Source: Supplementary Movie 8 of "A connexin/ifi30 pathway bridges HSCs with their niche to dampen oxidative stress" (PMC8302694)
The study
The authors ask how blood stem and progenitor cells and the surrounding niche cells in the embryonic tail handle reactive oxygen species, and whether gap junctions (connexin channels) take part. One tool is heptanol, a drug that blocks gap junctions in general.

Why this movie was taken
Gap junctions are used in many tissues, so the authors checked the cardiovascular system at different heptanol doses. This is a living myl7:DsRed embryo, about 48 hours post fertilization, treated with 1 mM heptanol; companion movies show an untreated embryo and one in 50 µM. DsRed (red/orange) marks the heart muscle (myocardium). The movie opens with two panels, apparently transmitted light on the left and red fluorescence on the right; by the end only a fluorescence view is shown. The exposure time at this dose, frame interval, playback speed and scale are not given, and no clock or scale bar is visible in the frames seen.

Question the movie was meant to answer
What do the shape and movement of the heart look like in an embryo exposed to 1 mM heptanol?

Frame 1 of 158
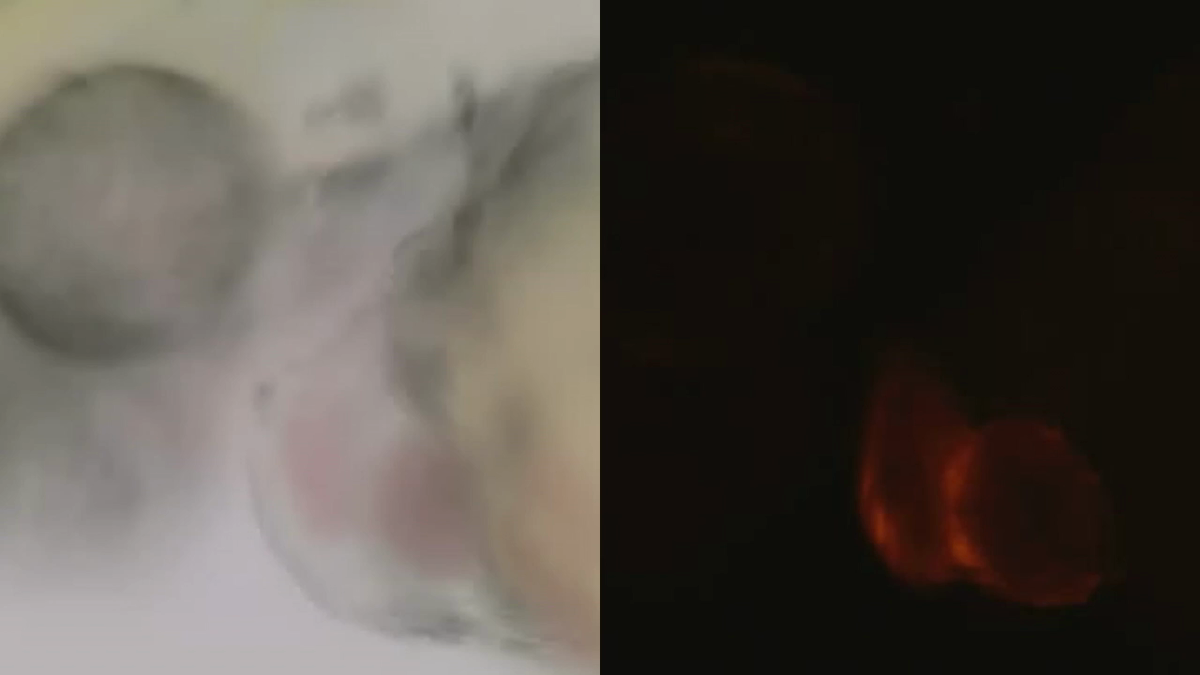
The 48-hour zebrafish heart is a two-chambered pump. Blood normally enters at the sinus venosus beside the yolk, passes through the atrium and atrioventricular canal into the ventricle, and leaves through the outflow tract toward the head. Pacemaker cells at the venous end start each beat. Gap junctions then carry the depolarization from one cardiomyocyte to the next, with a delay at the canal, so the atrium contracts before the ventricle. Heptanol closes these channels, and at millimolar doses it can also affect sodium currents and membranes. The movie therefore asks whether the myocardium still contracts as a coordinated unit in 1 mM.

At this moment the heart retains two distinct chambers, outlined by DsRed in the myocardium. The rounded, dimmer-walled chamber against the yolk is probably the atrium, and the longer, brighter one nearer the head and eye is probably the ventricle, with its thicker muscle. The bright band where they meet suggests wall seen edge-on near the canal. Both chambers look pink in transmitted light, so they contain red cells, and the atrium looks round and full. Clear space around the heart could reflect pericardial fluid, but edema needs the untreated comparison. A single frame cannot distinguish a filled, beating heart from an arrested one.

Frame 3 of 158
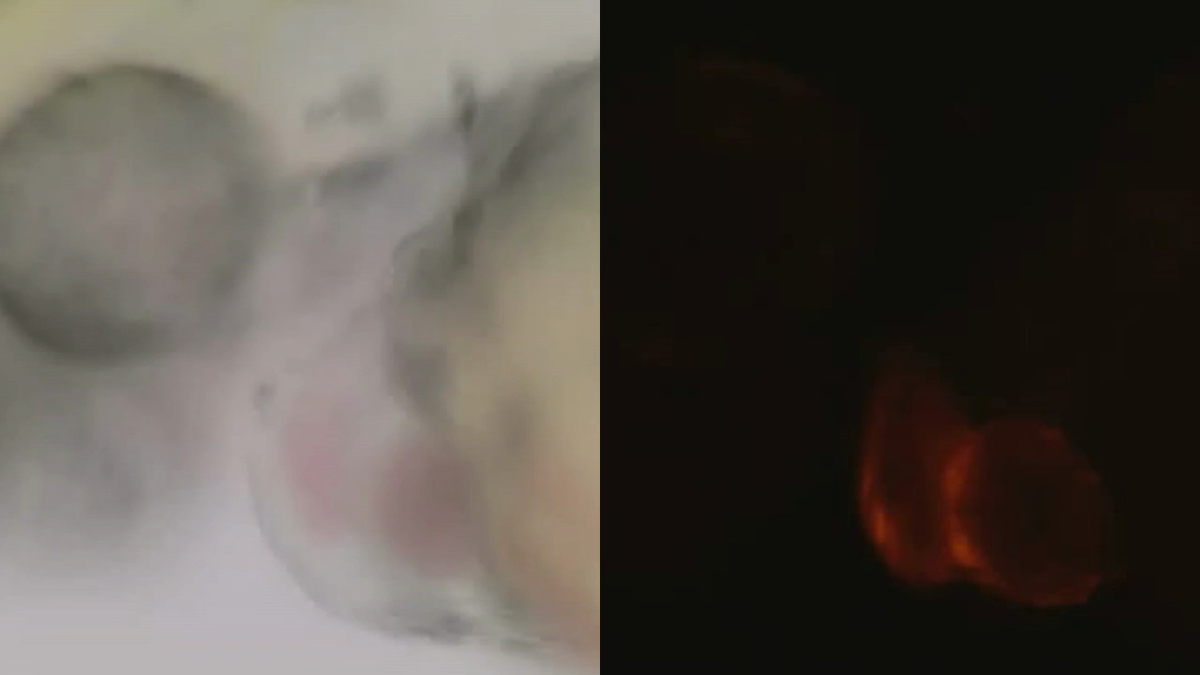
The heart did not visibly contract over these three frames: the DsRed-marked walls of both chambers keep their outline, the constriction between them stays put, and the pools of red cells inside neither shrink nor shift. With both chambers holding blood and neither wall shortening, the myocardium is either between beats or not being excited.

These frames cannot separate the two. A 48-hour zebrafish heart typically beats two to three times a second, so at ordinary video speed three frames would cover only a small part of one cycle, but the frame interval here is unknown. If 1 mM heptanol has uncoupled the cardiomyocytes or weakened their sodium current, the stillness should persist, or give way to slow, weak or local twitches. If conduction is intact, the atrium should soon narrow and the ventricle follow.

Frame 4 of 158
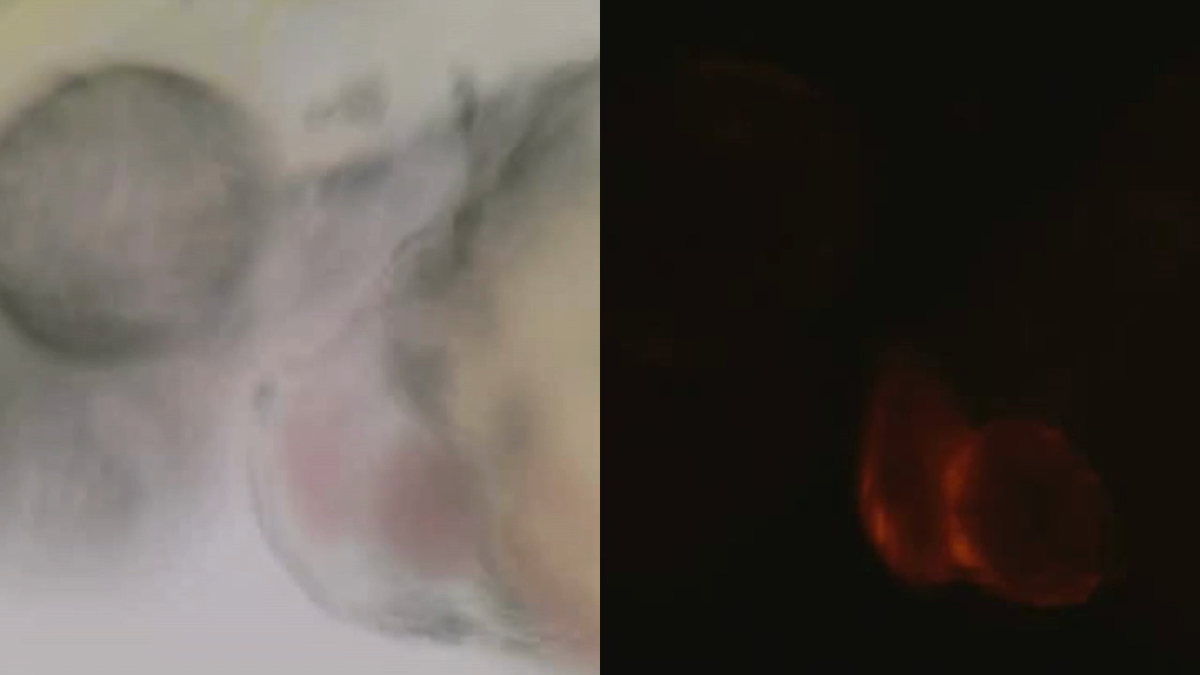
The heart still did not visibly contract. The DsRed-marked ventricular and atrial walls keep the same outline and the canal between them the same width, while the red-cell pools in both chambers stay in place. The slightly crisper edges in transmitted light come with no wall displacement, so they are not evidence of a beat.

The myocardium therefore looks relaxed, or nearly so, with blood retained on both sides of the canal, but this stillness says little about heptanol. In the companion movies of an untreated embryo and one in 50 µM, the DsRed-marked heart is equally motionless in the opening frames, although both clearly beat. A pause between beats, a slowed pacemaker, a failure of excitation and simple lack of new images would all look like this.

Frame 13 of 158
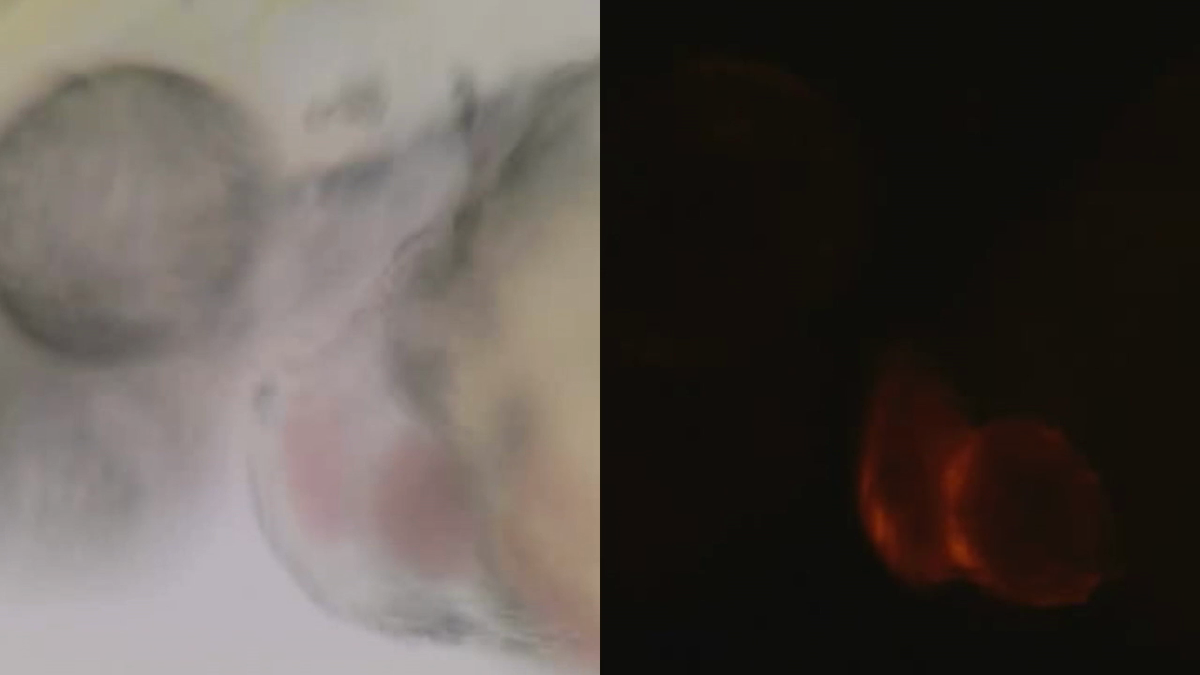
The myocardium stays close to its relaxed shape through frame 13. The DsRed-marked walls of both chambers hold their outlines, the canal between them barely shifts, and the red-cell pools neither empty nor exchange blood. The small tonal changes in transmitted light, mostly over the eye, do not involve the heart wall.

Only the last few frames are informative. The untreated and 50 µM hearts are also motionless through frame 9 of their movies, then change shape strongly at frame 10 and again at frame 13, whereas this heart does not. That first difference suggests that contraction in 1 mM is weaker or less frequent, but two images are too few to call arrest. Both chambers are still filled, which fits muscle that is not strongly activated better than muscle locked in contracture. Normal embryos of this age beat about 176 times a minute (PMC8558220), so beats can easily fall between sparsely sampled images.

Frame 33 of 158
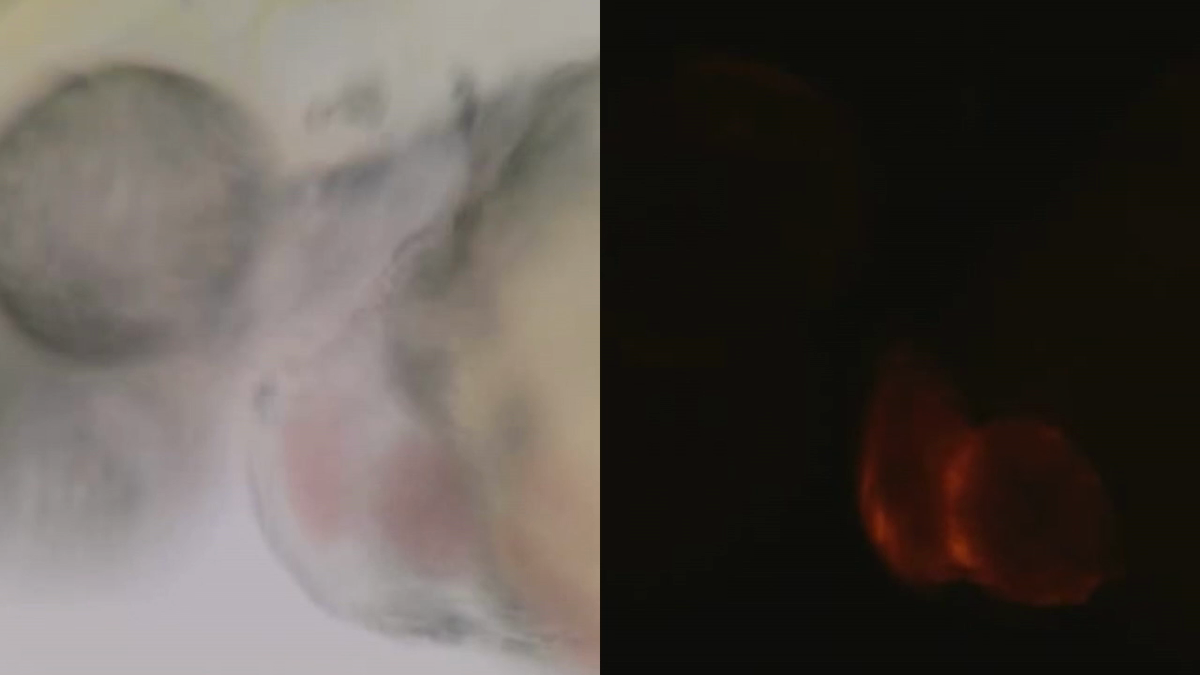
The atrium, or the canal muscle beside it, twitches weakly twice in this interval. The DsRed-marked wall between the chambers shifts toward the atrium and thickens at its lower end in frames 19 to 21, returns by frame 22, then does the same slightly more strongly in frames 25 to 27 and relaxes again. Each excursion is only about 2 to 3% of the heart's length, and each occupies one recorded image, since the heart image is renewed about every third frame.

The ventricular outline does not change with either twitch, so no ventricular response is visible. The atrial red-cell pool loses a little of its margin at frames 28 to 30, which may be a shallow emptying, but the ventricular pool shows no matching gain.

Some cardiomyocytes therefore remain excitable in 1 mM heptanol, and the pacemaker or the canal itself is probably still firing. The canal region can generate its own activity when drive from the sinus venosus is weakened (PMC8558220), so its movement alone does not prove that the signal came from the normal pacemaker.

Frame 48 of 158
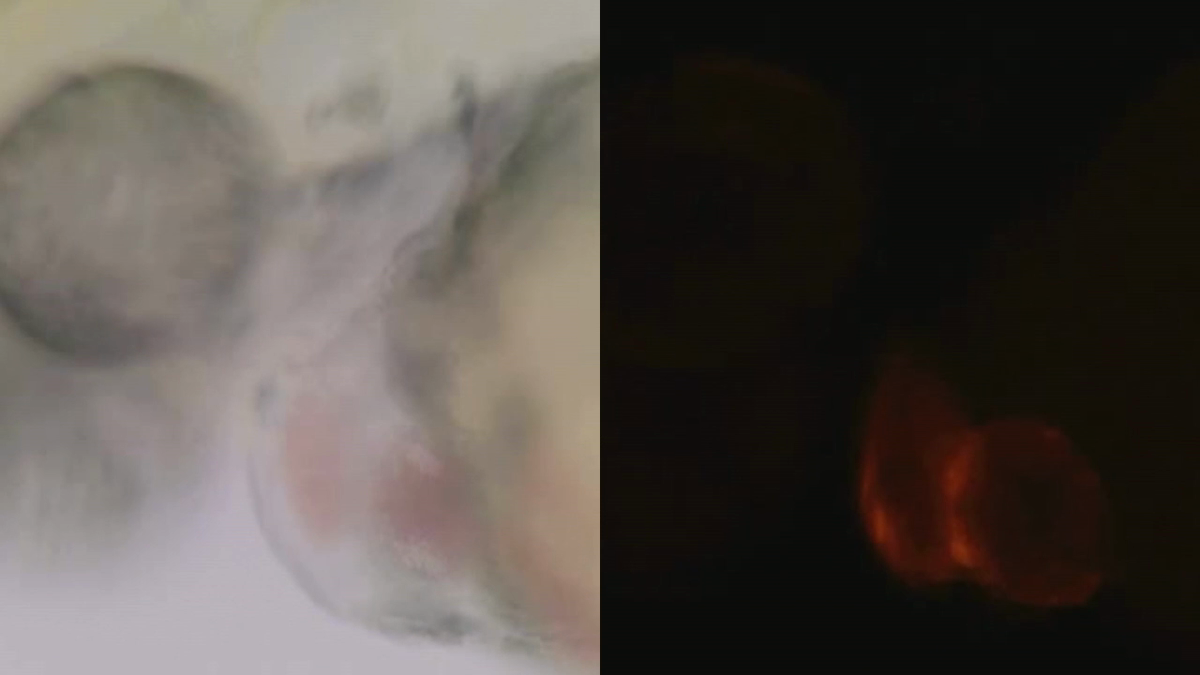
The atrium probably contracts twice, shallowly. Its red-cell pool draws into a smaller, denser patch at frames 37 to 39, losing roughly a fifth of its dark area, and refills by frame 40. At frames 46 to 48 it narrows again, by about 15%, with paler margins on both sides. Tissue away from the heart hardly changes when these events begin and the first ends, so they belong to the atrium. The ventricular pool does not broaden either time, so forward transfer of blood across the canal is not shown.

The DsRed-marked muscle also twitches, but at a different moment: the wall between the chambers shifts toward the atrium at frames 43 to 45, then largely returns. It is at rest when the pool first shrinks and nearly so the second time. The two panels were therefore probably recorded separately and cannot be read as one beat sequence.

Both signals agree that some atrial pacemaking and excitation persist at 1 mM heptanol. The two pool contractions start nine frames apart, but two events cannot establish a rate. No clear ventricular contraction is visible, so weak ventricular activation and block at the canal both remain possible.

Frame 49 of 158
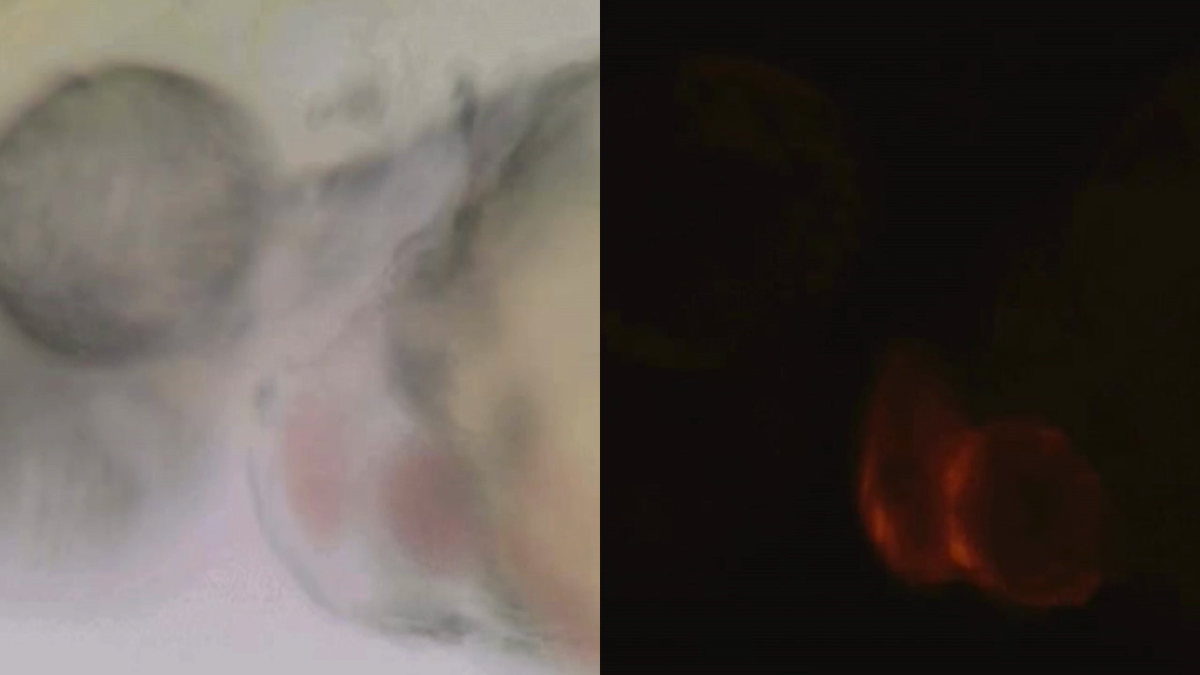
The atrium relaxes and refills. Its red-cell pool, narrowed for three frames, is again a smooth, rounded mass beside the yolk, though not quite as large as before the contraction. The narrowing began while the rest of the embryo was unchanged, so it was a real change in the atrium. The whole image is refreshed at this step, however, which makes the exact extent and speed of refilling uncertain.

The ventricular pool looks slightly narrower and sharper, but tissue far from the heart changes by nearly as much at the same refresh, so this is not evidence of a ventricular beat or of blood passing forward.

The DsRed-marked walls keep essentially the same outline. As their twitches have not coincided with the pool changes, that does not argue against an atrial beat. Contraction that moves only part of the atrial blood fits surviving but weak atrial activity in 1 mM heptanol.

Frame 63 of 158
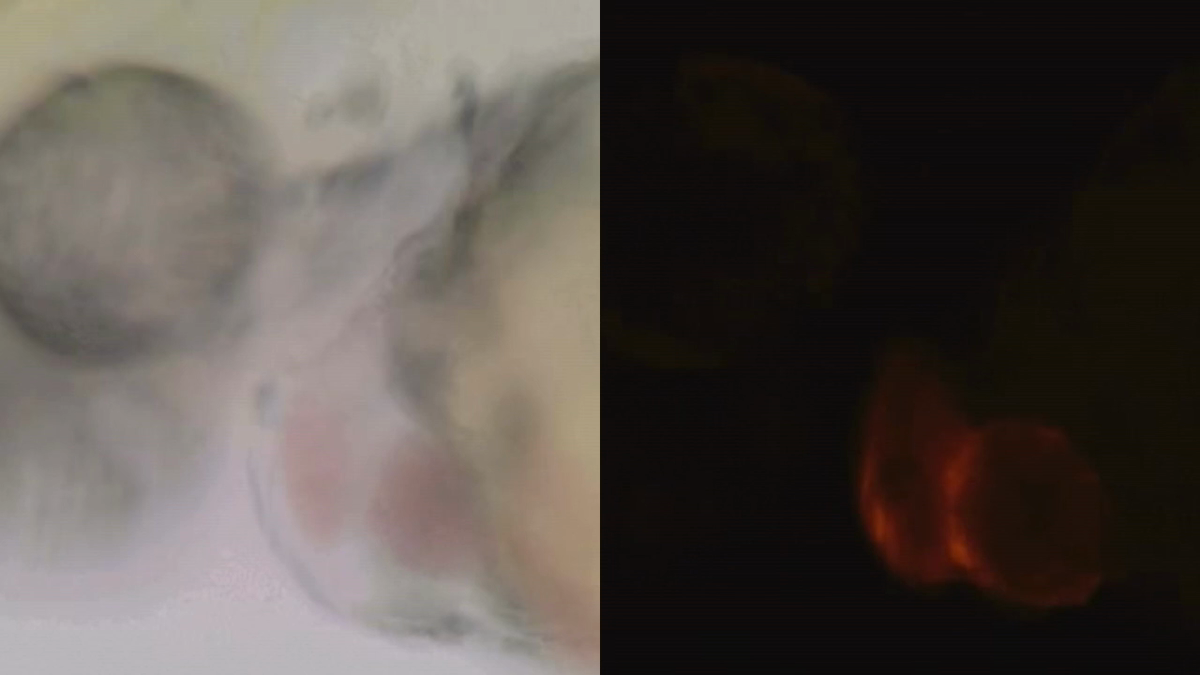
The heart shows no contraction from frame 49 to frame 63. The DsRed-marked atrial and ventricular walls hold their outlines, and the canal between them does not shift. The atrial red-cell pool broadens slightly to near its former size by about frame 60, which would fit the atrium finishing its refilling, though slow sharpening of the image would look similar.

The two atrial emptyings that began at frames 37 and 46 were nine frames apart, and a steady rhythm would place another near frame 55. None is visible. The atrium is therefore beating irregularly, pausing, or contracting too weakly or briefly to be recorded. Untreated and 50 µM hearts change shape repeatedly over the same stretch of their movies, so the quiet belongs to this heart rather than to the recording format alone.

A pause with both chambers relaxed and filled points to intermittent pacemaking or intermittent spread of excitation into the atrium. Loss of coupling, reduced sodium current or reduced calcium current in 1 mM heptanol could each cause it, and the movie reports none of these directly.

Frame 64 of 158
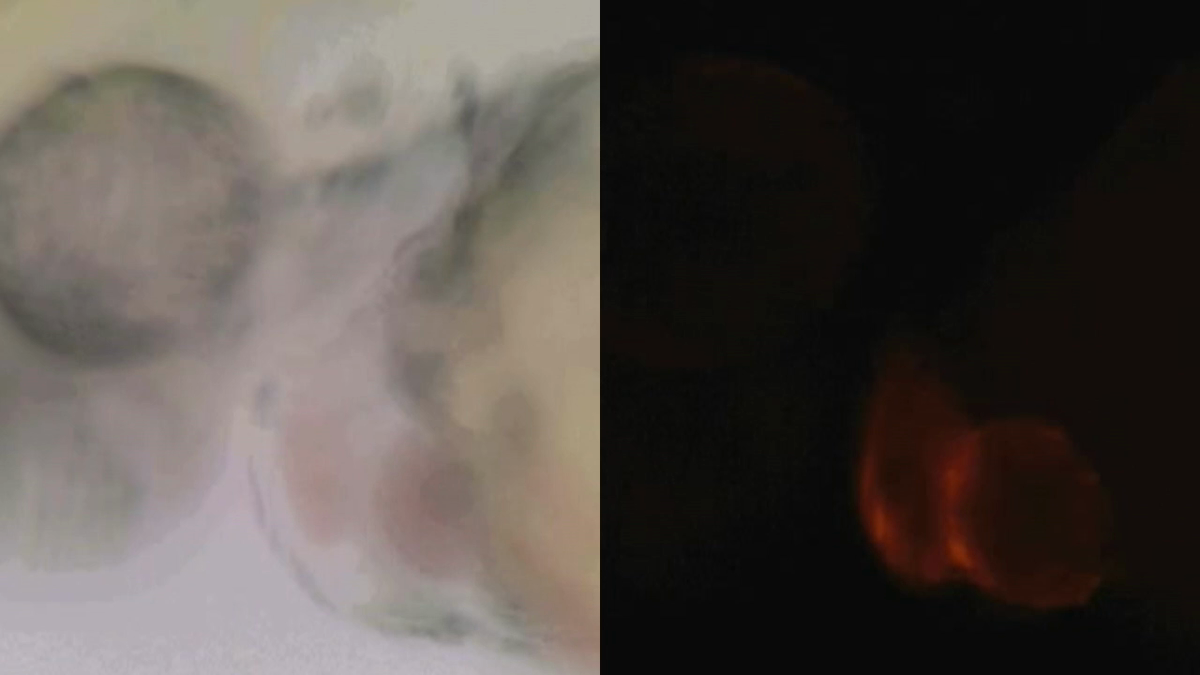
The heart does not visibly beat between these two frames. Both chambers stay filled, and the DsRed-marked atrial and ventricular walls and the canal between them keep their outlines. The red-cell pools turn paler and browner, but both do so together, along with the eye and surrounding tissue. A beat should instead empty one chamber as the other fills, so this is not evidence that blood moved or that red cells lost oxygen.

The image texture resets across the whole view, and the atrial pool keeps its size through it, unlike the shrinkages that began at frames 37 and 46.

The myocardium therefore remains relaxed, extending the pause since the last atrial emptying. One frame step adds nothing about whether the pacemaker, cell-to-cell conduction or excitability itself limits the beat in 1 mM heptanol.

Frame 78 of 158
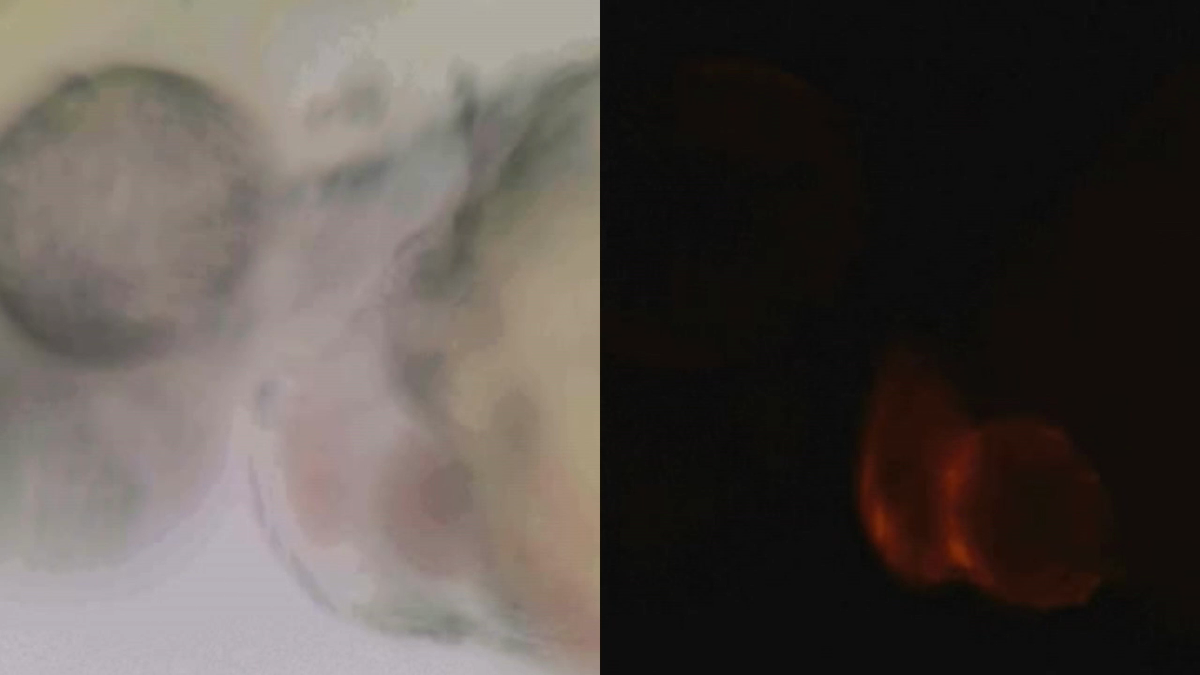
The heart remains in the same relaxed, filled state through frame 78, with no beat visible. The DsRed-marked walls of both chambers, the canal between them and the tapered ventricular end toward the outflow tract keep their outlines, and the red-cell pools stay in place. DsRed dims a little across both chambers without wall movement, probably from bleaching or video encoding rather than a change in the muscle.

Sustained relaxation says something about the cardiomyocytes. Muscle overloaded with calcium or depleted of ATP tends to lock into contracture, which would shrink the chambers and squeeze blood out. Neither chamber does so here, so resting calcium is probably still low and the contractile filaments disengaged. That fits loss of electrical activation or of its coupling to contraction in 1 mM heptanol better than gross muscle injury. Calcium and voltage are not reported here, however, and very brief or slow, infrequent beats could still be missed.

